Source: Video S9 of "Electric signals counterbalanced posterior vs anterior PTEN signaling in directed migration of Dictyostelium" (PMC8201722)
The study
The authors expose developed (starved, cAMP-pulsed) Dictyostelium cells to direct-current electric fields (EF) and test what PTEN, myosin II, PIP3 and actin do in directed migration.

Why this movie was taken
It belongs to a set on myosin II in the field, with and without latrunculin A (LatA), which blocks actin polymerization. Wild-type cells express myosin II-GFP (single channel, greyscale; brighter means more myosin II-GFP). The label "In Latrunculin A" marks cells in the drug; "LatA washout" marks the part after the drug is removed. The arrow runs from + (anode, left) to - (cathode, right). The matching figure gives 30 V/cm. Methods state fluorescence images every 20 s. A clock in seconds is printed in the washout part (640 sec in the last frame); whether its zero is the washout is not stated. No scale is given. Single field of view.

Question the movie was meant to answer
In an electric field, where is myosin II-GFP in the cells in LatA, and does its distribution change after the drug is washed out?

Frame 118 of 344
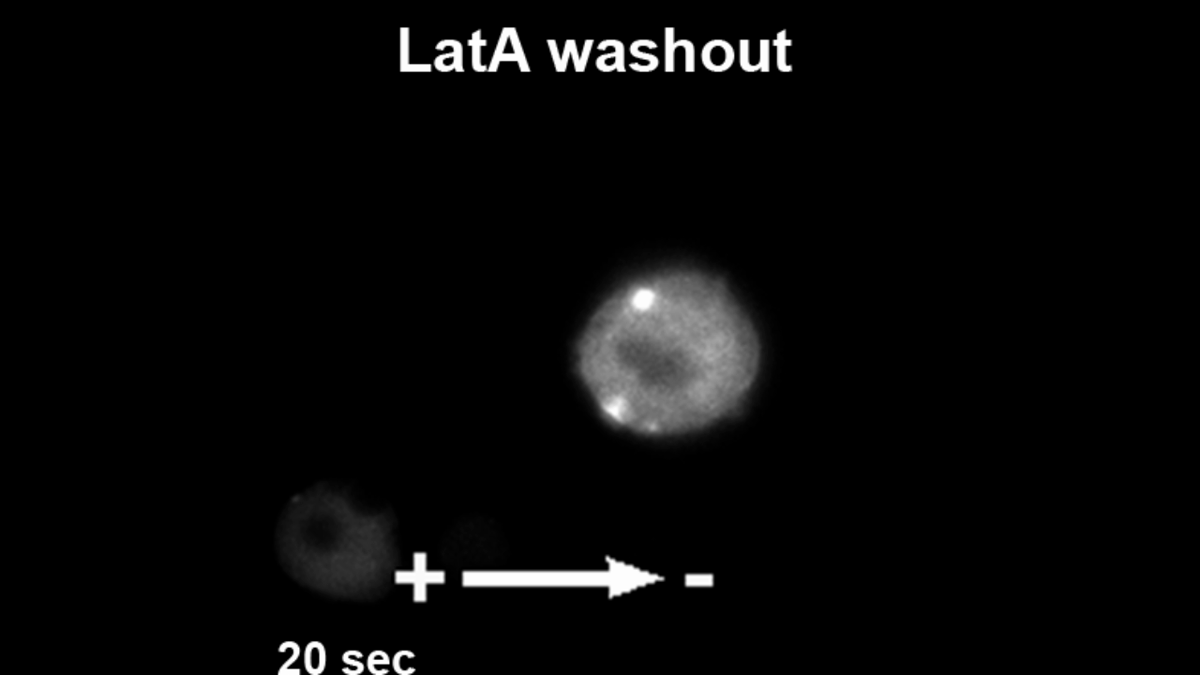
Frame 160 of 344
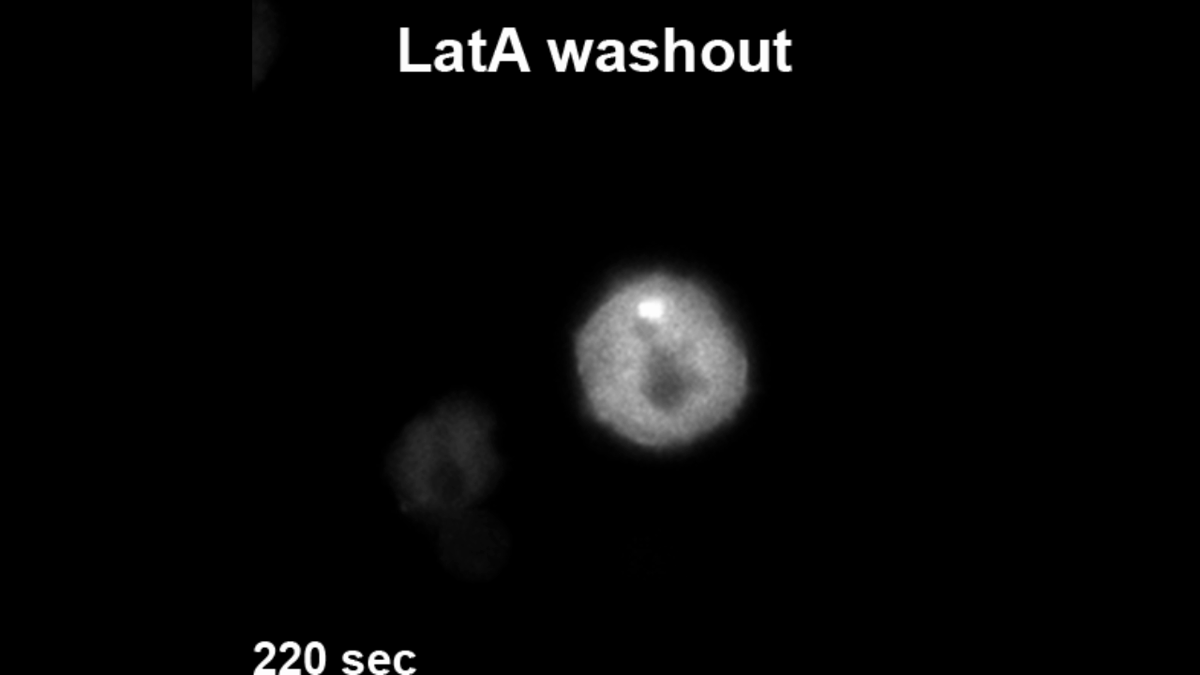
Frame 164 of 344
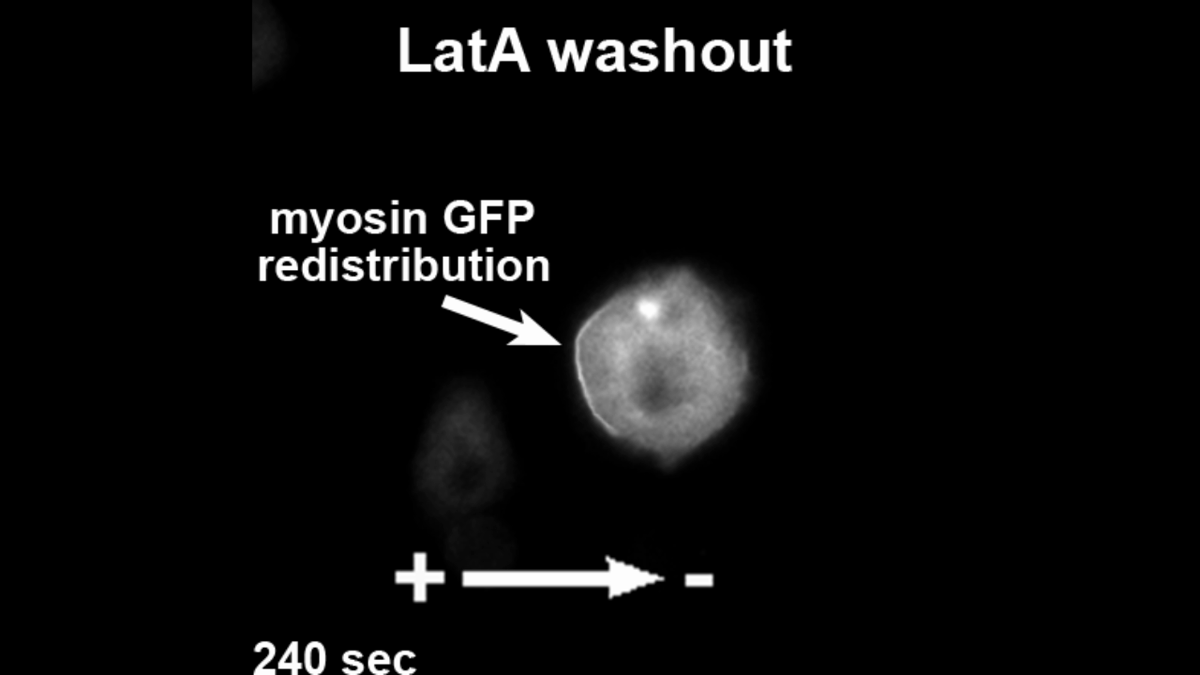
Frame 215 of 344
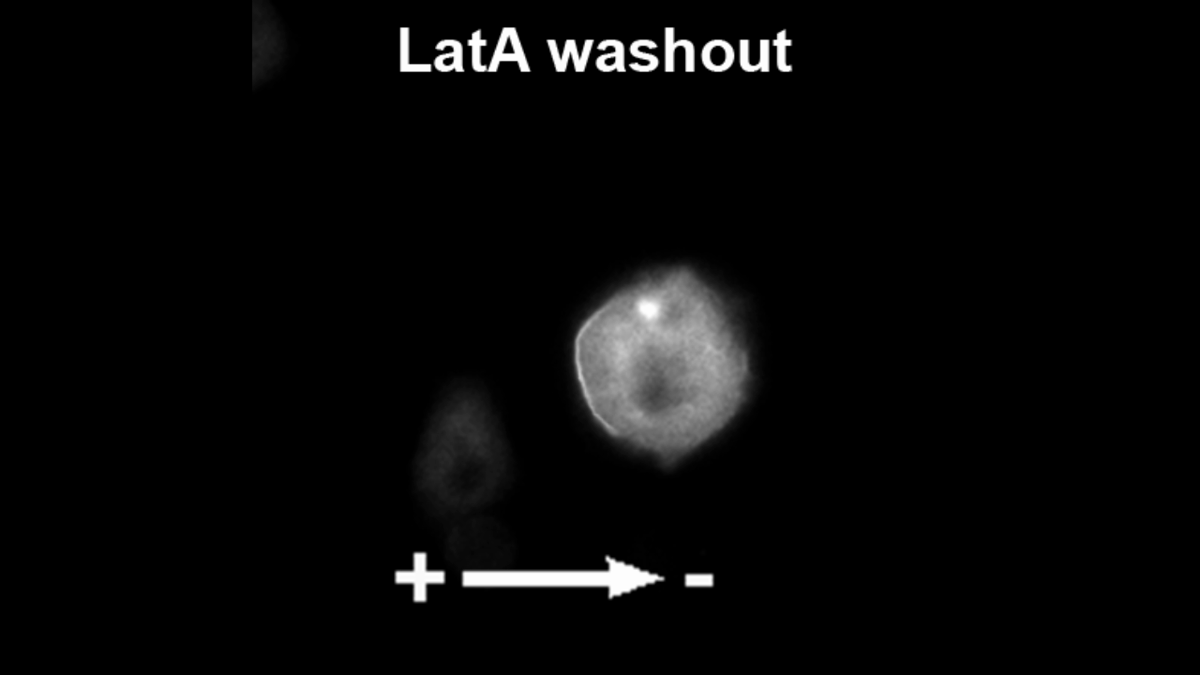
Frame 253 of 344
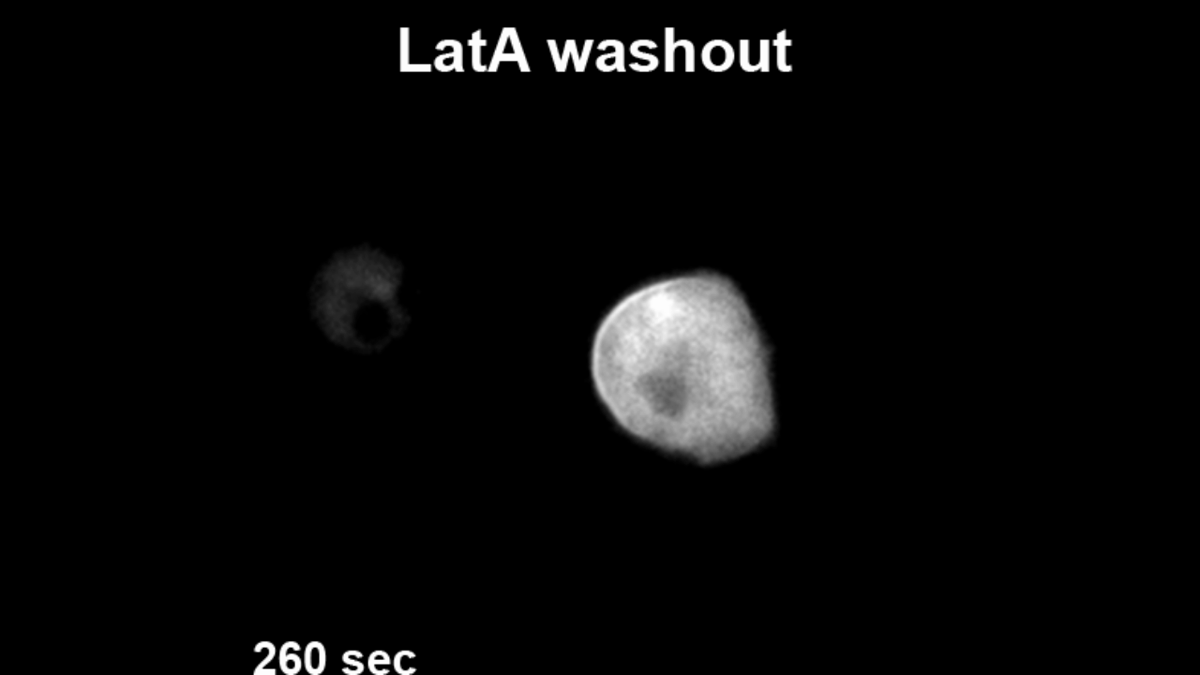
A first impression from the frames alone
An early washout myosin II cluster sits where the tail forms about 500 s later. Seen: a compact cluster is present at 20 s on the washout clock. It recurs near the end of the anode-facing rim (240-280, 420, 500 s) and lies in the tail from 520 to 640 s. The final tail forms at this lateral end of the rear, not at its centre. Known: myosin II and cortical actin are enriched at the rear of migrating Dictyostelium. Inference: an actomyosin body made during actin recovery may act as a landmark that biases where the rear corner settles, so the cell's history could help set polarity alongside the field. Passive sweeping of an aggregate into the tail is an equal alternative, and the 240-260 s break and fading around 340 s make identity uncertain.

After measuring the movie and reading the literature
Myosin clump and later tail, one recovering cell
In one amoeba recovering from an actin-blocking drug in an electric field, one of two bright clumps of the motor protein myosin II seems to stay on the same side of the cell and lies in the tail some eight minutes later, but the other clump faded, the cell had been touching a neighbour, and nothing shows that the clump put the tail there.

First, what is missing. The claim that an early myosin II body helps place the tail needs many washout cells, a no-field or reversed-field washout, and ablation. None can be run here: there is one testable cell (1 of 1), and of its two early bodies one is followed by a tail and one is not.

What is seen is real. After latrunculin washout the large cell carries a compact bright body on its upper anode side, before the thin rim that the authors describe at 240 s. Much later the body lies in the tail at 128-134 degrees, close to the outline's tip at 119-128 and well to one side of a rear directly opposite the final motion. Tracking backward from the tail reaches the upper early body in 6 of 6 settings, and forward in 5 of 6. But random starting points often end on it too (15-44 of 60 in five settings), and at 260 s, just after a focus or exposure change, it is no stronger than the best rim spot. Continuity is likely, not proven.

Other measurements go against a landmark. The lower body was the stronger at 5 of the first 7 time points, then faded by 200 s. From 420 to 460 s the cell moved towards the body's side, and a cell at the left edge shows that this is not stage drift. The dim neighbour abutted the cell at 400-500 s and parted from it as the tail formed, so contact may have shaped the tail. A field-limited rear would fall within 20 degrees of either body with a chance near 0.44 (my arithmetic). The printed clock differs by 140 s from Fig. 3, so the body's age is unsure.

Drug-free electrotaxing cells in S7 show no such body, and injected bodies are recovered in 67 of 73 cell-frames. S7 used a weaker field, so the contrast does not isolate the drug. Latrunculin-only S8 has weak, shifting spots.

The body is visible in Figs 3i-j and 4e-f without comment in the passages searched. The nearest paper reports posterior myosin II aggregates in Dictyostelium when actin is stabilised, and cites them for myosin that cannot disassemble. With MG132 in the medium, a passively retained aggregate is the best account, though inferred. What is left as new is narrow: in one cell, an early body at the angle of the later tail. The cause is untested.

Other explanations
(a) Field plus neighbour contact set the tail, and the body's position is coincidental (about 20%). For: neighbour abuts at 400-500 s and separates as the tail forms; the cell moves up, away from it. With a tail anywhere in the anode 180 degrees, chance of falling within 20 degrees of one given body is about 0.22, of either of two about 0.44 (my arithmetic, uniform model). Against: the body is inside the tail at each sampled time, 520-640 s.
(b) Landmark: the body biases tail position (about 8%). For: it is present first, and backward tracking leads to it in 6 of 6 settings. Against: n=1; an equal or stronger body faded with no tail; the cell first moved towards the body's side.
(c) The body marks a vacuole or organelle that sits at the rear (about 7%). For: a dark vacuole next to it at about 300-380 and 460-500 s (by eye). Against: not evident at 20-240 s; no second channel.
(d) Two different bodies joined across 240-280 s (about 5%). For: refocus, steps, 0.39 v 0.38 at 260 s. Against: 103 degrees before, 108-110 after.
(e) Pure imaging artefact: rejected; it moves with the cell and is in Figs 3 and 4.

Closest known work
Nearest: PMC12849310 (opened). Dictyostelium GFP-myosin II forms aggregates at the posterior end under jasplakinolide, and the authors cite their earlier work that non-disassembling myosin II forms a posterior aggregate in migrating cells. Same: compact myosin II mass at the rear. Left as new: in one cell recovering from latrunculin in a field, an early body at the angle of the later tail, seen before the rim. 
PMC3199247 (opened): recovery from actin depolymerization passes through repeated symmetry breaking and small actin clusters, with filamentous myosin II in the tail-like area; no lasting myosin II body or field in the passages read.
PMC5863766 (opened): local rear myosin II precedes and is required for retraction in a repellent, not in cAMP; not a compact body.
PMC8595366 (opened): myosin II/RhoA make the neutrophil-like rear refractory; cytoskeletal memory discussed; other cell type.
PMC9037949 (opened): myosin II clusters at the FRONT of Dictyostelium near blebs, so a cluster need not mean rear.
PMC8942472 (abstract only): cortical waves in Dictyostelium electrotaxis. PMC8184920 and PMC13503823 (abstracts only): lysosomes at the leukocyte uropod and myosin II.

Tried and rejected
Presence in LatA: in S8 (looks like the same cell pair, not stated) spots are weak and shift, from mostly about 90-135 degrees early to mostly 0-80 late, with exceptions. In S9's LatA part, spots or patches lie at 108 degrees in the first time point and mostly 190-265 after. Focus changes at 0 to 20 s (median 145 to 117), so neither origin in LatA nor new formation on washout can be claimed.
Drug-free S7: a first spot test was contaminated by rims (ratios up to 1.16). A stricter depth-and-roundness test gives 4 of 73 cell-frames, all rim, tip or texture by eye, against 15 of 19 sampled washout frames; injected bodies recovered in 67 of 73. S7 has few cells, 10 V/cm by the figure, not 30 V/cm, and a different image scale.
Dim neighbour: no compact body visible at raised gain after 20 s, but too faint to count as negative.
S6 PTEN-GFP washout: membrane signal, no internal body by eye. S5: small edge spots in LatA, by eye.
Long-range sweeping: not shown. Tracking as proof of identity: weakened by the random-seed control.

